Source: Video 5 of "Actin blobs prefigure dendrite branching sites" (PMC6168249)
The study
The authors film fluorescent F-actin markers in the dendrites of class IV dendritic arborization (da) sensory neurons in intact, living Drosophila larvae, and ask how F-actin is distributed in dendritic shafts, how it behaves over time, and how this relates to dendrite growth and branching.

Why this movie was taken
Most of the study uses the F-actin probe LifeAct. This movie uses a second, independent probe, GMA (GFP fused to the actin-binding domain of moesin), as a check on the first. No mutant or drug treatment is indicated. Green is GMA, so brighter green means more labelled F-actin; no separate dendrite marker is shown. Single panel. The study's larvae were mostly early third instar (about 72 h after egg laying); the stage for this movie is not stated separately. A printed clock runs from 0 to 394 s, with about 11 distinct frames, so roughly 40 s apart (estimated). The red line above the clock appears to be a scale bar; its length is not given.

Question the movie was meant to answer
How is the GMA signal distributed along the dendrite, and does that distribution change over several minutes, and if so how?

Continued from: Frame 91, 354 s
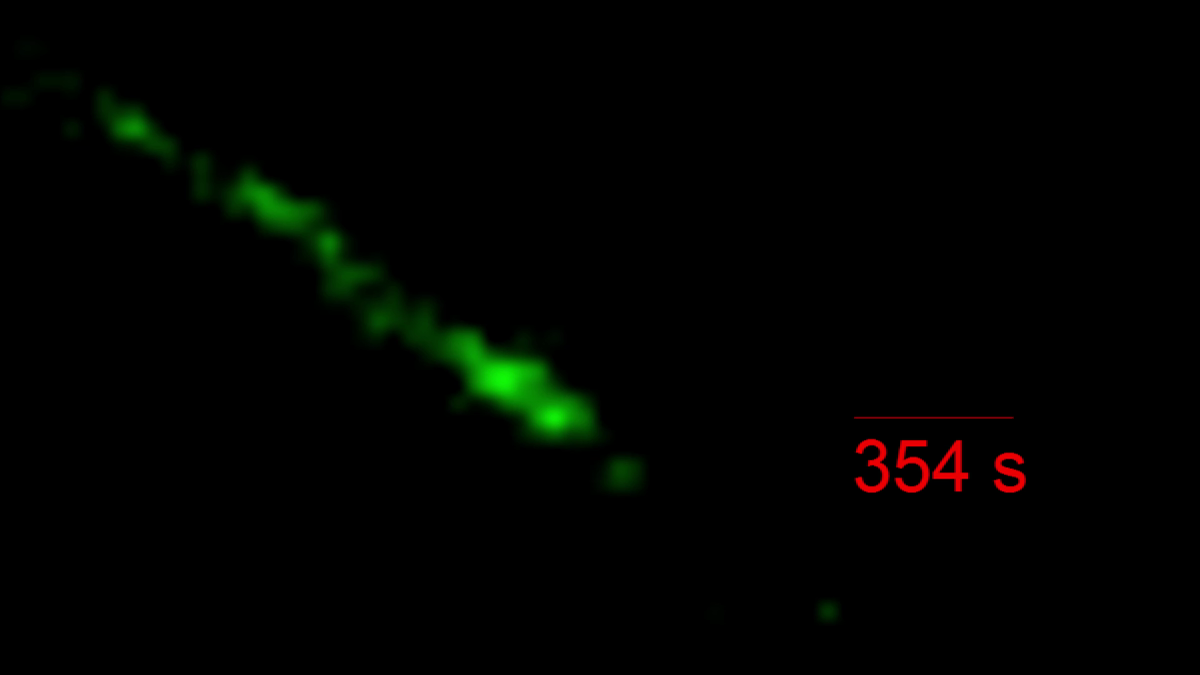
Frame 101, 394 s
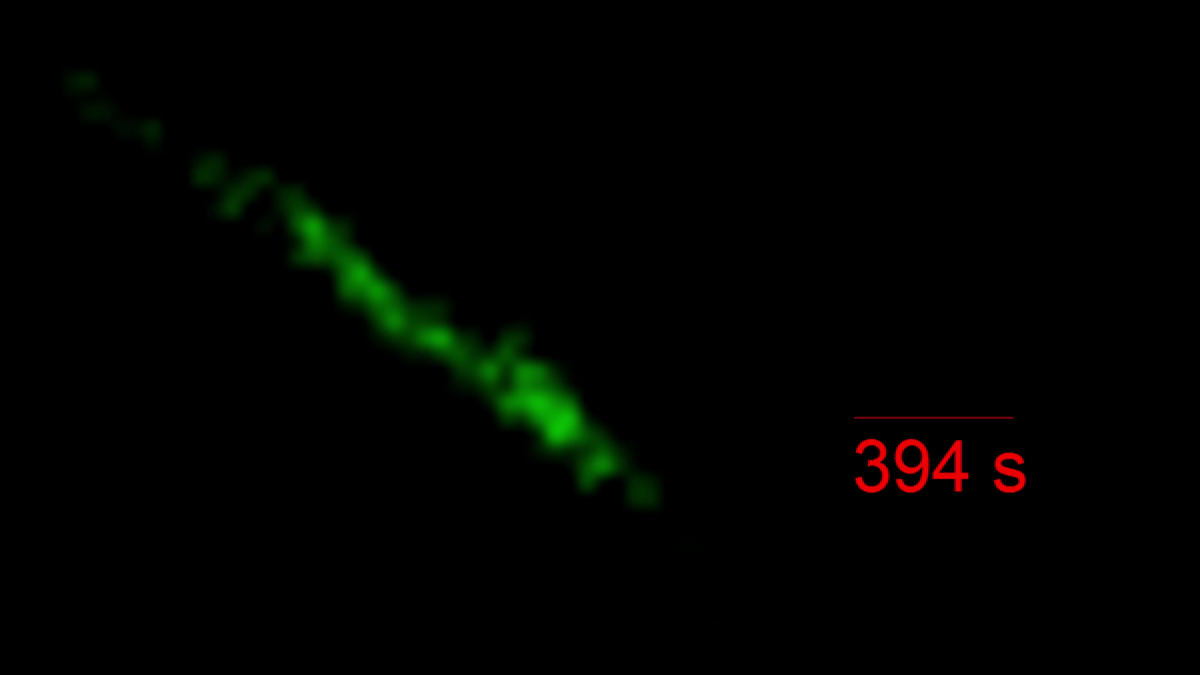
The dendrite disperses its concentrated F-actin again within 40 s. The double pool loses its sharper focus and about a fifth of its signal, while the flank behind it recovers from weak strands to a nearly continuous beaded chain. Probably bundles in the pool were severed or uncrosslinked while filaments assembled along the flank. That recovery argues against simple stretching of the shaft. At the opposite end, the outer patch that had barely moved fades to fragments, though a focus change could contribute. The next patch inward also leaves its place; it either faded or advanced to become the first bead of the refilled flank.

Continued travel remains possible: from that bead to the pool, the F-actin pattern best matches the previous one shifted further along by a fifth to a third of the scale bar. Because this shift would include the flank, local tissue motion could share in it. The peak coincides with the pool's farther focus, so that focus may instead have stayed put. A dim notch and a short side extension appear beside the pool, but nothing shows the extension growing into a branch.

Over 394 s, GMA therefore reports an uneven F-actin distribution that is repeatedly remodelled: the dominant pool held its place for about two minutes, then shifted steadily along the shaft while its compactness varied irregularly. Local turnover probably contributes, but movement of filaments along the shaft remains possible.

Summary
Class IV da neurons carry F-actin under the dendrite membrane, where assembly, crosslinking, severing and depolymerization set how much accumulates at any place. GMA shows one dominant F-actin pool and smaller patches separated by near-dark gaps at 0 s. By 79 s a neighbouring patch has become the dominant pool, and it stays in nearly the same place until 197 s while its interior rearranges and small pools beside it come and go within 40 s. It then shifts along the shaft in every interval to 354 s, first as a bright condensed core at 236 s, then as a longer pool at 276 s, a narrow peak at 315 s and a double pool at 354 s. By 394 s it has dimmed while F-actin refills the flank behind it. From 197 to 394 s the site of strongest F-actin shifts by almost two scale-bar lengths, roughly a third of the bar every 40 s. Local turnover and bundling probably drive much of the remodelling, with propagation or transport along the shaft in the second half.

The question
GMA signal is uneven along the dendrite, in enriched patches separated by weak stretches, and this pattern changes over minutes. The movie answers both points clearly: unevenness shows in every frame, and comparing 0, 118, 197, 315 and 394 s shows the change. Total signal does not decline overall, so bleaching does not explain it. How it changes is answered only partly. Patches brighten, fade, merge and split, and the main enrichment first changes place one way (0 to 79 s), pauses, then shifts further the other way (197 to 394 s). Forty-second sampling cannot separate a travelling pool from successive local assembly, and without a membrane marker focus and volume effects remain. A companion movie of the study sampled about every 19 s also shows an F-actin enrichment changing position along a shaft, so shifting enrichments are not peculiar to this recording. This is one dendrite; agreement with LifeAct needs a matched side-by-side comparison.

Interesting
First, the dominant enrichment advances at a nearly steady pace between 197 and 354 s, while a patch near the opposite end occupies the same place from 236 to 354 s. This could be a self-propagating zone of actin assembly, or transport of filaments; actin waves in cultured hippocampal neurons appear to propagate by directional treadmilling [PMC5372798]. I am confident of the displacement, unsure of the mechanism. Photoconverting labelled actin in the pool, with imaging every few seconds and a membrane marker, would separate them.

Second, the pool's compactness varies as it moves. Its brightest stretch holds most of the dendrite's signal share at 236 s, less at 276 and 315 s, more at 354 s and less again at 394 s. Crosslinkers or myosin II could gather filaments that cofilin-type severing then loosens. Confidence is low, since focus changes contribute and there is no regular cycle. Volumetric imaging with myosin II or cofilin knockdown would test it.

Third, the pool pauses from 79 to 197 s and shows short side extensions at 158 s, with another near the shifted pool at 394 s. In other class IV neurons, new branches arise where F-actin puncta sit, some of which moved there first, and the signal roughly doubles in the minute before outgrowth [PMC12516318]. Here the paused pool grows more modestly after 79 s and no branch appears, so it may have been a site that did not mature; confidence is very low. Longer imaging with a membrane marker could show whether branches emerge where pools pause.

